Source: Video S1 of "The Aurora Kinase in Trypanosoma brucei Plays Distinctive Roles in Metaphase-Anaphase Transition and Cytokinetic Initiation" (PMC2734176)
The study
The authors add VX-680, an inhibitor of TbAUK1, to synchronized procyclic-form T. brucei at different cell cycle stages, and follow cell cycle progression and the chromosomal passenger complex (TbAUK1, TbCPC1 and TbCPC2).

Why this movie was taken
It is the live recording without inhibitor, for comparison with treated cells. The cell expresses TbCPC1 tagged with EYFP at its own gene locus (green); DNA is stained with Hoechst (red). Filming began in anaphase. Four panels, left to right: transmitted light (gray; the caption mentions both DIC and phase), TbCPC1-EYFP, DNA, and merge. The cell lies on an agarose pad. Images were taken every 1 or 2 min, with Z-stacks at -1, 0 and +1 µm around an auto-focused plane. The printed clock runs from 0 to 159 min. Scale bar 5 µm. Whether this cell came from a synchronized culture is not stated in the caption.

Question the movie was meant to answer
Where is TbCPC1-EYFP in a living cell from anaphase onward, does its position change, and how does that relate in time to changes in the DNA and cell shape?

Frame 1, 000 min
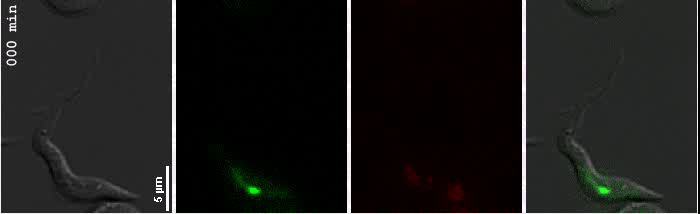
This is a procyclic *T. brucei* cell, the insect-stage form, which carries a nucleus, a kinetoplast (the DNA of its single mitochondrion, docked at the flagellar base) and a flagellum along the body. All three must be duplicated and partitioned before the cell splits. From other work, mitosis is closed, with the spindle inside an intact nuclear envelope, and cytokinesis cleaves the cell lengthwise from the anterior end. TbCPC1 works with TbAUK1 and TbCPC2 in the chromosomal passenger complex, so its EYFP tag reports where that complex may be acting. This uninhibited cell tests whether TbCPC1 changes place between chromosome segregation and cleavage.

The cell is now in anaphase: its nuclear DNA has parted into two faint Hoechst masses along the body axis, and TbCPC1 is concentrated in one compact focus in the gap between them. That fits the central spindle, although no spindle marker is shown. A fainter haze could be unbound protein, out-of-focus light or autofluorescence. The small DNA spot between the masses is probably a kinetoplast, since dividing procyclic cells commonly place one between their nuclei. The body is still a single, undivided spindle shape with flagellar material extending beyond its anterior end, and no furrow is evident.

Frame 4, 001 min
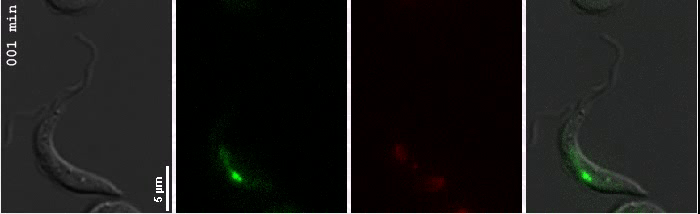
The cell is still holding its passenger complex at the middle of the anaphase figure. While the body swings into a smoother arc, probably driven by flagellar beating, the TbCPC1 focus turns with it and stays between the two nuclear DNA masses. The masses remain about 5.5 µm apart, so no further segregation is detectable in this minute. Keeping its place as the cell bends suggests that TbCPC1 is anchored to an internal structure, most simply the central spindle.

Part of what I called haze is better described as a faint TbCPC1 streak, running from the focus to the anterior nuclear mass and visible in both frames. It could be protein along the spindle or in the nucleoplasm still joining the daughter nuclei, since mitosis is closed. The focus lies beside the presumed kinetoplast spot rather than on it, although movement between exposures could shift the channels. No cleavage furrow is visible.

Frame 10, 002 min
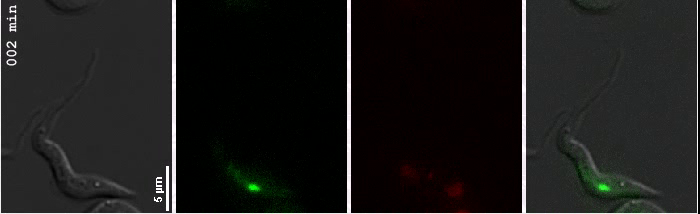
The cell is still in the same stage of anaphase, with its passenger complex held midway between the separated nuclei. Its anterior half has kinked into an S-shape, probably through flagellar beating. Despite this, the nuclear DNA masses stay about 5.5 µm apart, and the TbCPC1 focus remains nearly equidistant from them. The focus is slightly elongated, and its long axis has turned with the local body axis, as expected if TbCPC1 is bound along an aligned structure such as the central spindle rather than drifting freely. The faint TbCPC1 streak toward the anterior nucleus also persists and bends with the cell.

The focus lies about 1 µm to one side of the presumed kinetoplast, as it did a minute ago despite the bending. A real separation between the two is therefore more likely than the motion shift I allowed for earlier. The new kink is a bend in an undivided body, with no visible cleavage furrow, and TbCPC1 has not begun to relocate.

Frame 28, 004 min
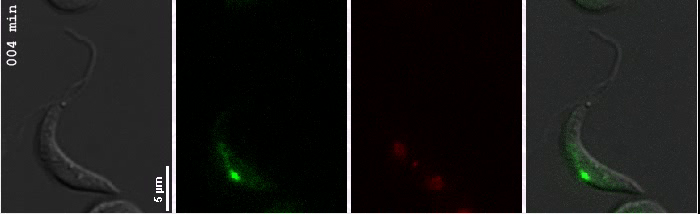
The cell remains in the same stage of anaphase, its passenger complex still midway between the daughter nuclei. The S-shaped kink eases by 3 min and has opened by 4 min into one smooth arc, probably as the flagellar wave driving it passed. The nuclear DNA masses stay about 5.5 µm apart, so this reshaping is a reversible bend rather than cleavage or further chromosome separation.

TbCPC1's focus turns with the body and lies about 3 µm from each mass, displaced toward the convex side of the arc, while the presumed kinetoplast remains on the concave side. The streak now looks narrower and reaches the anterior nucleus. That slightly favours TbCPC1 along a spindle or narrow nuclear bridge over diffuse cytoplasmic haze, although sharper focus could explain the clearer outline. No matching streak is evident toward the posterior nucleus, and no furrow or relocation of TbCPC1 is visible.

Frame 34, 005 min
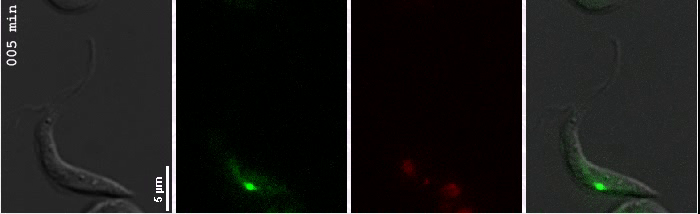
The cell is still in the same stage of anaphase, holding its passenger complex midway between the daughter nuclei. The gentle arc has tightened into a sharper bend near the anterior nucleus and the posterior half has swung round, probably because the flagellum is still beating while the agarose restrains the body. The nuclear DNA masses stay about 5.5 µm apart, with the TbCPC1 focus about 3 µm from each. Its long axis has turned with the posterior half, and the anterior streak still meets it at the bend, which again suggests attachment to a spindle or nuclear bridge that flexes with the body.

The focus now lies only about 0.5 µm from the presumed kinetoplast, down from more than 1 µm. This weakens my earlier case for a stable separation: bending, rotation or movement between exposures could all change the gap, so it is not evidence that TbCPC1 is moving onto the kinetoplast. No furrow is visible.

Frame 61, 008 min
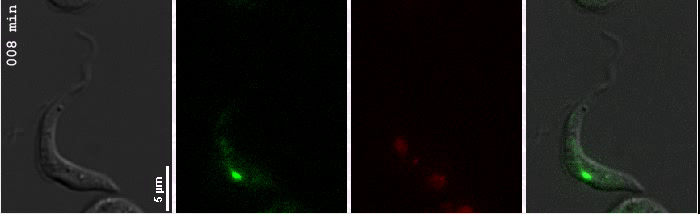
The cell is still in the same stage of anaphase, holding its passenger complex between the daughter nuclei while the flagellum keeps reshaping the body. The bend relaxes by 6 min, sharpens into a kink at 7 min and opens into a smooth arc by 8 min, so this is again reversible bending, not furrowing. The nuclear DNA masses remain about 5.5-6 µm apart, a difference no larger than the scatter expected as the body flexes. TbCPC1 stays roughly midway, on the convex side of the arc, consistent with a tethered position.

The gap from the TbCPC1 focus to the presumed kinetoplast has reopened to about 1.5 µm, which further argues against recruitment to the kinetoplast. The anterior streak now has a slightly brighter patch overlying the anterior nucleus, as a small nucleoplasmic pool would give. However, faint signal continues beyond that nucleus, so my spindle or nuclear-bridge reading cannot explain all of it; cytoplasmic protein or autofluorescence probably contributes.

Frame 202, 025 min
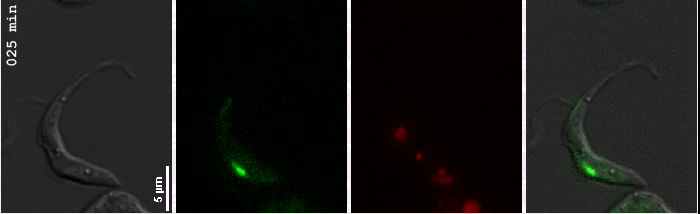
The cell may be starting to move its passenger complex out of the spindle midzone. By 21-22 min, and more clearly at 25 min, a narrow TbCPC1 line lies along the convex edge of the anterior body, about 3-3.5 µm beyond the anterior nucleus. Spindle or nuclear-bridge protein should not reach that far, so this is probably a surface or cortical pool. In fixed procyclic cells, part of the complex already forms a bar on the dorsal side during anaphase B (PMC2396291), where the daughter's anterior tip is tethered. The line is still faint, and better focus on the earlier anterior haze could mimic it.

Most TbCPC1 has not left: its focus is still bright and somewhat elongated between the nuclei. The nuclear DNA masses have drifted from about 5.8 to 7 µm apart, suggesting slow late-anaphase separation, although bending affects this distance.

The cell also appears to have its second kinetoplast in place. A compact DNA spot stands out on the inner edge of the posterior nuclear mass from about 14 min, while the first kinetoplast remains between the nuclei. Duplicated kinetoplasts would therefore already be apart while TbCPC1 is at the midzone. No furrow is visible, so any relocation precedes visible cleavage.

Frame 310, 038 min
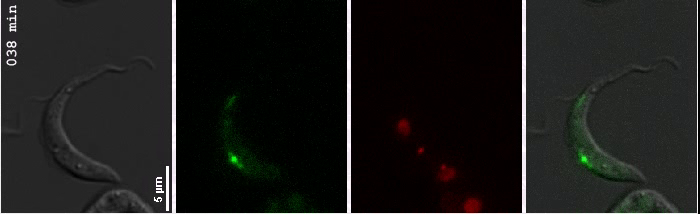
The cell now appears to hold two pools of its passenger complex: most still at the spindle midzone, and a small one on the anterior convex edge. The anterior TbCPC1 line fades at 27 min but reappears from 28 min as a streak about 1.5 µm long at the same site, about 3 µm ahead of the anterior nucleus, through repeated flagellar beats. That weakens the focus artefact I raised, and a bound cortical structure is more likely. A thin filament meets that edge near the line, but it has been there since the first minutes and runs off toward the edge of the field, so it is probably a neighbour's flagellum rather than the tip of the new one.

The midzone TbCPC1 is mostly a narrow bar from 29 min, and by 38 min a compact spot with a thin tail toward the posterior nucleus. Its area falls from about 1.0 to 0.7 µm², so the pool may be shrinking as the central spindle is remodelled. From about 34 min most frames place it slightly nearer the anterior nucleus, by at most 1 µm, a shift that rotation of the figure could also give. The nuclear DNA masses are about 7 µm apart, the spacing they reached at 25 min, so separation has apparently stopped. No furrow is visible, and direct transfer between the pools cannot be seen.

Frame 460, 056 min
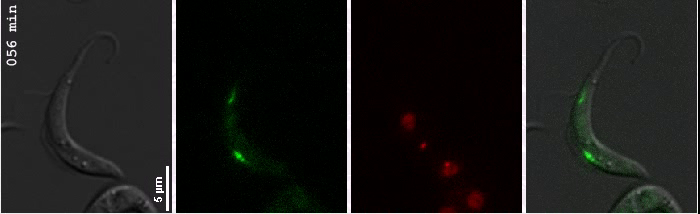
The cell is building up the anterior pool of its passenger complex while the midzone pool stays reduced. The TbCPC1 streak shortens from about 1.6 to 0.9 µm, and its brightest point shifts from about 3 to 2.2 µm ahead of the anterior nucleus, while the nucleus-to-kinetoplast spacing stays near 3.2 µm. By 47-56 min it is roughly two to three times as strong as at 30 min whenever sharp; its blur at 50 min, during a strong bend, is probably a focus effect. TbCPC1 may be gathering at the new attachment zone before cleavage, although no attachment-zone marker is shown.

Most TbCPC1 is still between the nuclei. Its focus stays slightly nearer the anterior nucleus until about 51 min, then swings back to the middle by 53-56 min, so the offset was not the start of migration. It remains smaller than in the first half hour, about 0.7 against 1.0 µm², apart from blurred frames, so the thinning is probably real. A falling midzone and a rising anterior pool fit gradual relocation, but separate loss and recruitment would look the same. The nuclear DNA masses stay about 6.5-7 µm apart, and no furrow is visible.

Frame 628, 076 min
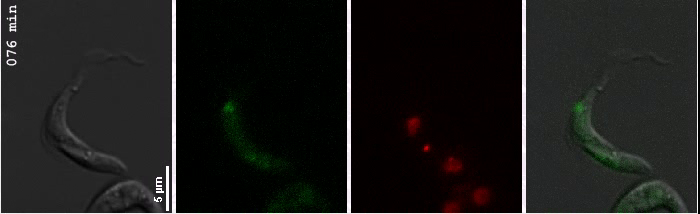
The cell finishes taking its passenger complex off the spindle midzone, while the anterior pool remains. The midzone TbCPC1 focus has shrunk to about 0.4-0.5 µm² by 58-72 min, roughly half its starting area. It is still distinct between the nuclei at 74 and 75 min, and is missing at 76 min, leaving only haze there and toward the posterior nucleus. A slow decline thus ends in a last step of about 1 min, which suggests abrupt release or local degradation of the remainder, perhaps as the central spindle disassembles. The DNA is still sharp, but one frame cannot exclude the midzone having tilted out of focus.

Anterior TbCPC1 is now mostly a compact spot about 2 µm ahead of the anterior nucleus, and has continued to strengthen modestly while the midzone shrinks. It could be gathering at the new attachment zone tip. It does not jump in brightness at the last step, so wholesale transfer at that moment is not shown.

The thin filament that touched the anterior edge drifts off the cell by about 61-69 min while TbCPC1 stays put, so it was probably a neighbour's flagellum. A thin second outline along the convex side more likely marks the cell's own new flagellum. The nuclei have not separated further, and no clear furrow is visible.

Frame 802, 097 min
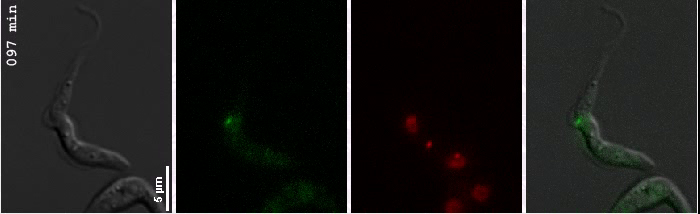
The cell is moving its remaining TbCPC1 focus rearward, as expected if the passenger complex travels with an advancing cleavage furrow. The focus slips from about 1.9 µm ahead of the anterior nucleus to about 1.2 µm by 90 min and 0.9 µm by 97 min, while its distance from the kinetoplast falls from about 5 to 4 µm. Because both landmarks agree across different bends, real travel is more likely than a viewing effect. The slow pace, roughly 0.05 µm/min, suits progressive furrowing better than rapid motor transport.

The midzone stays empty throughout with the DNA still in focus, so the tilt I considered at 76 min is now unlikely; TbCPC1 has left that site. The nuclei remain about 6.5 µm apart, so this relocation occurs without further segregation.

The thin second outline on the convex side now starts just behind the TbCPC1 focus in many frames and runs back past the kinetoplast, as a new flagellum and its daughter's edge would. A step in the body recurs there from about 82 min and is notch-like at 97 min, possibly the division fold or furrow. Sharp bending gave milder steps before, and separate daughters are not resolved, so the onset of cleavage stays uncertain.

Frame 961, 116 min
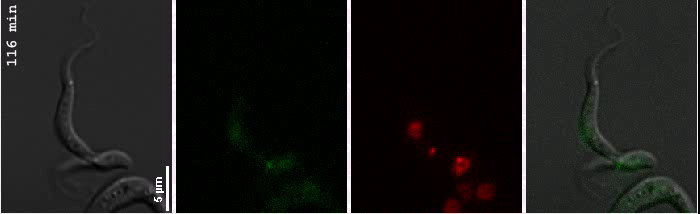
The cell is now dividing visibly, and its passenger complex travels with the cleft. At 100-103 min a thin flap stands off the convex side. A flagellum swings free of the body beside the anterior nucleus at 104 min, and at 107 min a whole free arm hangs from the convex side, probably the anterior end of the new-flagellum daughter. It loops across to the concave side at 109 min, and by 113-116 min it meets the main body close to the TbCPC1 focus. That supports my reading of the 97 min fold as the furrow.

TbCPC1 stays beside the anterior nucleus until about 103 min, is about 1 µm behind it at 105-106, near the kinetoplast at 109, and about 2 µm past the kinetoplast at 116. Its advance is fastest, about 0.8 µm/min, between 106 and 109 min, just as the arm comes free, then slows to about 0.3 µm/min. The beating free flagellum may help pull the daughters apart. The focus is dim and sometimes diffuse, and is not resolved at 107 min, so a continuous track is inferred.

The DNA barely moves, and the second kinetoplast still overlies the posterior nucleus. The daughters still appear joined posteriorly.

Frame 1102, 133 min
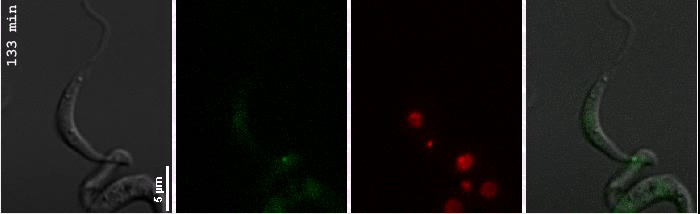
The cell is continuing late cytokinesis, with its passenger complex still at the cleft as the daughters' last connection shifts rearward. The TbCPC1 focus moves steadily from about 2 to 3.8 µm beyond the kinetoplast and from nearly 2 to about 0.7 µm from the posterior nucleus. At 133 min it sits where the tapering rear of the presumed old-flagellum daughter meets the other daughter, whose arm has folded back beside a neighbouring cell. That position fits TbCPC1 at the advancing furrow tip.

The pace is now about 0.1 µm/min, although the free arm keeps swinging. This weakens my suggestion that flagellar pulling set the earlier speed; the dim track around 106-116 min may also have exaggerated that burst.

Faint TbCPC1 over the anterior nucleus may be a small nuclear pool. The daughter nuclei stay about 6-7 µm apart, and the daughters remain in contact, so final separation is not shown.

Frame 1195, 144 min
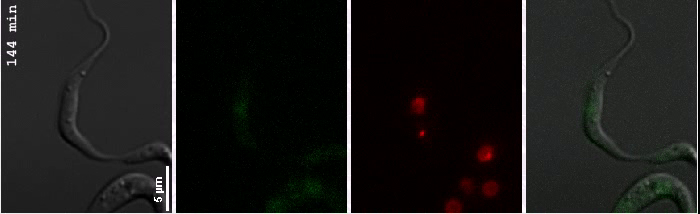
The cell has reached the last stage of cytokinesis: its daughters now lie nearly tail to tail, joined by at most a thin posterior bridge. The presumed new-flagellum daughter swings its free arm away from the folded position by 140 min and extends in the opposite direction by 144. The daughter nuclei stay about 7 µm apart until 142 min, then reach roughly 9 µm. The kinetoplast keeps its 3 µm spacing from the anterior nucleus, so they move as one daughter's set. This is whole-cell repositioning, probably driven by flagellar beating, rather than renewed chromosome segregation. At several poses the posterior DNA shows two masses about 1 µm apart, as a nucleus and its kinetoplast would. Separation of the daughters is not yet demonstrable.

TbCPC1 remains at the junction through 141 min, though dim and blurred at 137-138, is only a diffuse patch at 142-143, and has no focus at 144 although the bridge is sharp. The passenger complex may be released or degraded as cleavage ends, but one frame cannot exclude focus or dimness. The remaining haze runs along the body and resembles that in neighbours, weakening my suggestion of a nuclear pool.

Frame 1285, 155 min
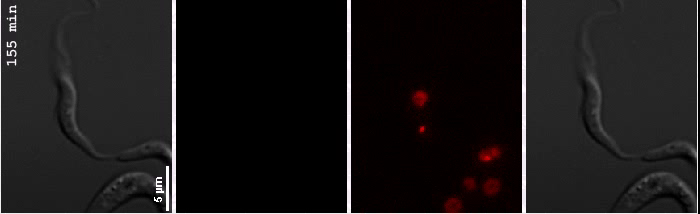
The cell is holding its two daughters tail to tail, and abscission is still not demonstrable. They keep meeting at the thin posterior bridge while the anterior arm beats through several curves, so a physical link probably remains. In other work, procyclic daughters can stay joined this way for some time before flagellar motility helps part them. The nuclei stay roughly 9-10 µm apart.

TbCPC1 forms no focus at the bridge from 146 to 153 min, across changing poses, making the single-frame focus error I allowed for less likely. The passenger complex has probably been released or degraded before final separation, although bleaching could hide a weak remnant. The remaining haze is repeatedly brightest around the anterior nucleus, so a nuclear pool stays possible, but the body is also thickest there. The complete EYFP blackout at 155 min also removes the neighbours' signal, so it is a recording gap rather than protein loss.

The posterior nucleus now looks elongated, with the presumed second kinetoplast shifting across it, probably because that daughter is rolling.

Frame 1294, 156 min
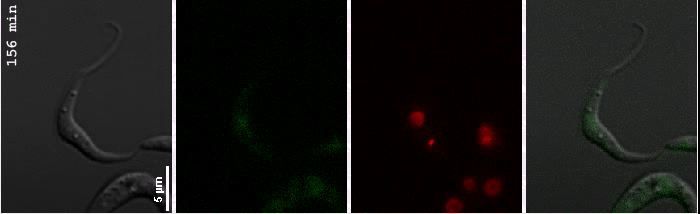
The cell is still without a TbCPC1 focus at its daughters' junction, which further supports loss of the passenger complex before final separation. EYFP returns at 156 min in the neighbours as well as here, confirming that the 155 min blackout was a recording gap. Only a weak haze remains along the thicker part of the anterior daughter.

The daughters are shifting about their junction. The anterior daughter curls into a deeper arc, and the posterior one now meets its tapered tail only at a narrow tip contact. The nuclei fall from about 10 to 8 µm apart, while the kinetoplast stays roughly 3 µm from the anterior nucleus. The posterior nucleus lies about 2 µm outside its body outline, although the anterior DNA fits its outline, so that daughter probably swung between exposures. The shorter spacing is therefore not retraction of segregated DNA. Such independent swinging suggests a flexible or already broken link, but abscission remains unresolved.

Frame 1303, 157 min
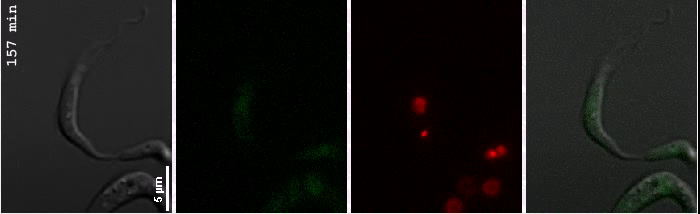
The daughters still meet tail to tail as the junction shifts about 2.5 µm toward the anterior daughter. Its deep arc opens and its flagellum is blurred and wavy, so beating is probably moving the pair. Keeping contact through this displacement slightly favours a remaining flexible tether over the broken link I allowed for, although touching or overlapping tails would look the same.

The posterior daughter's DNA again resolves into two masses about 1 µm apart, now in clear order along its body: a brighter compact spot on the tail side, probably its kinetoplast, and a dimmer one beyond it, probably its nucleus. With the anterior daughter's kinetoplast also tailward of its nucleus, about 3 µm away, each daughter appears to have inherited one of each, in the usual trypomastigote order. The posterior DNA again fits its body outline, and the nuclei are back to about 10 µm apart, supporting a swing between exposures at 156 min. TbCPC1 remains weak haze in both bodies, with no focus at the junction.

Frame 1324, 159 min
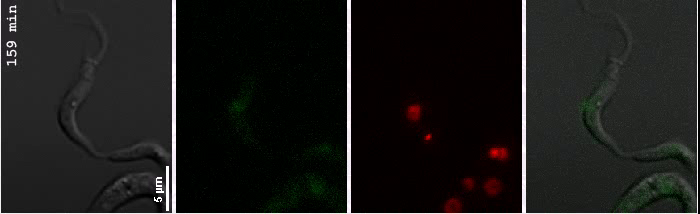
The daughters end the movie still touching tail to tail, so abscission is not captured. The anterior daughter's flagellum keeps beating and bends its body into an S. The nuclei stay about 10 µm apart, with its kinetoplast still about 3 µm from the nucleus. The posterior daughter's compact and dimmer DNA masses remain paired, supporting one nucleus and one kinetoplast each.

TbCPC1 still has no focus at the junction. A faint patch lies roughly over the anterior nucleus, and a neighbour has a rounder one over its own nucleus. I was therefore wrong to count the neighbours' haze against a nuclear pool; some TbCPC1 may be nuclear, perhaps newly made or retained.

Over the whole movie, midzone TbCPC1 shrinks as an anterior pool grows, and the midzone empties about 30 min before a free daughter arm is seen. The anterior focus then moves rearward with the cleft and disappears before separation. This fits a passenger complex serving mitosis and then cleavage, but direct transfer and function are not shown here.

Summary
This procyclic trypanosome segregates its nuclear DNA, then splits lengthwise from the anterior end, and TbCPC1 changes place between these two jobs. From 0 to 75 min, TbCPC1 forms a focus between the daughter nuclei, probably on the central spindle, turning with the body as the flagellum bends it. A second pool appears on the anterior convex edge at about 21-25 min, possibly at the new flagellum attachment zone. From about 30 min this pool strengthens and tightens into a spot while the midzone focus shrinks to about half its area. The midzone focus is gone by 76 min. The anterior spot has meanwhile drifted rearward, from about 3 to 2 µm ahead of the anterior nucleus by 60 min and to about 0.9 µm by 97 min. A fold beside it is suspected to be the furrow at 82-97 min; a flagellum swings free at 104 min and a free anterior arm is clear at 107 min. TbCPC1 follows the cleft past the kinetoplast to the posterior junction, where a focus lasts until 141 min and is absent from 144 min. The daughters, each apparently with one nucleus and one kinetoplast, remain in contact tail to tail at 159 min.

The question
The movie answers the question partly, and well for position. TbCPC1 starts between the segregated nuclei (0 and 5 min), is lost there while an anterior spot remains (76 min), tracks the cleft rearward (97-141 min), and has no junction focus at 144 or 159 min. The nuclei have already parted at the start, move from about 5.5 to 7 µm apart by 25 min and then stop, and the second kinetoplast is discernible on the posterior nucleus from about 14 min. The move therefore follows most DNA segregation. It precedes visible cleavage: the midzone empties about 30 min before the free arm, although the start of the fold is uncertain. The dim track at 106-116 min is partly inferred. Spindle, attachment-zone identity, direct transfer, function and final separation are not shown, and this is one cell.

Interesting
First, the two TbCPC1 pools coexist for roughly 50 min, and the anterior one grows as the midzone shrinks. In fixed cells too, a dorsal bar appears while part of the complex is still at the midzone (PMC2396291). This fits gradual relocation, but the anterior pool does not jump when the last midzone protein goes, so recruitment from the cytoplasm remains possible. I am fairly sure of coexistence, moderately sure of the opposite trends because the midzone signal is near the display limit, and unsure of the source. Photoconverting midzone TbCPC1, alongside an attachment-zone marker, would test this.

Second, the midzone focus persists for 75 min although nuclear separation stalls near 7 µm, and after a slow decline its remainder vanishes within about 1 min. A switch-like release could end late anaphase. Imaging, Hoechst or agarose may have prolonged the stage, but another TbCPC1-EYFP cell imaged only every 10 min also took about 60 min from the midzone dot to the dorsal side (PMC2583928). The abrupt last step is fairly certain. A spindle marker, lower light exposure and proteasome inhibition timed to late anaphase could separate these explanations.

Third, the junction loses TbCPC1 at least 15 min before the movie ends with the daughters still touching. Abscission might not need the complex to stay there, but bleaching could hide a remnant. My confidence is moderate. Bleaching cytoplasmic GFP in one daughter would test continuity, and a brighter tag would test loss.

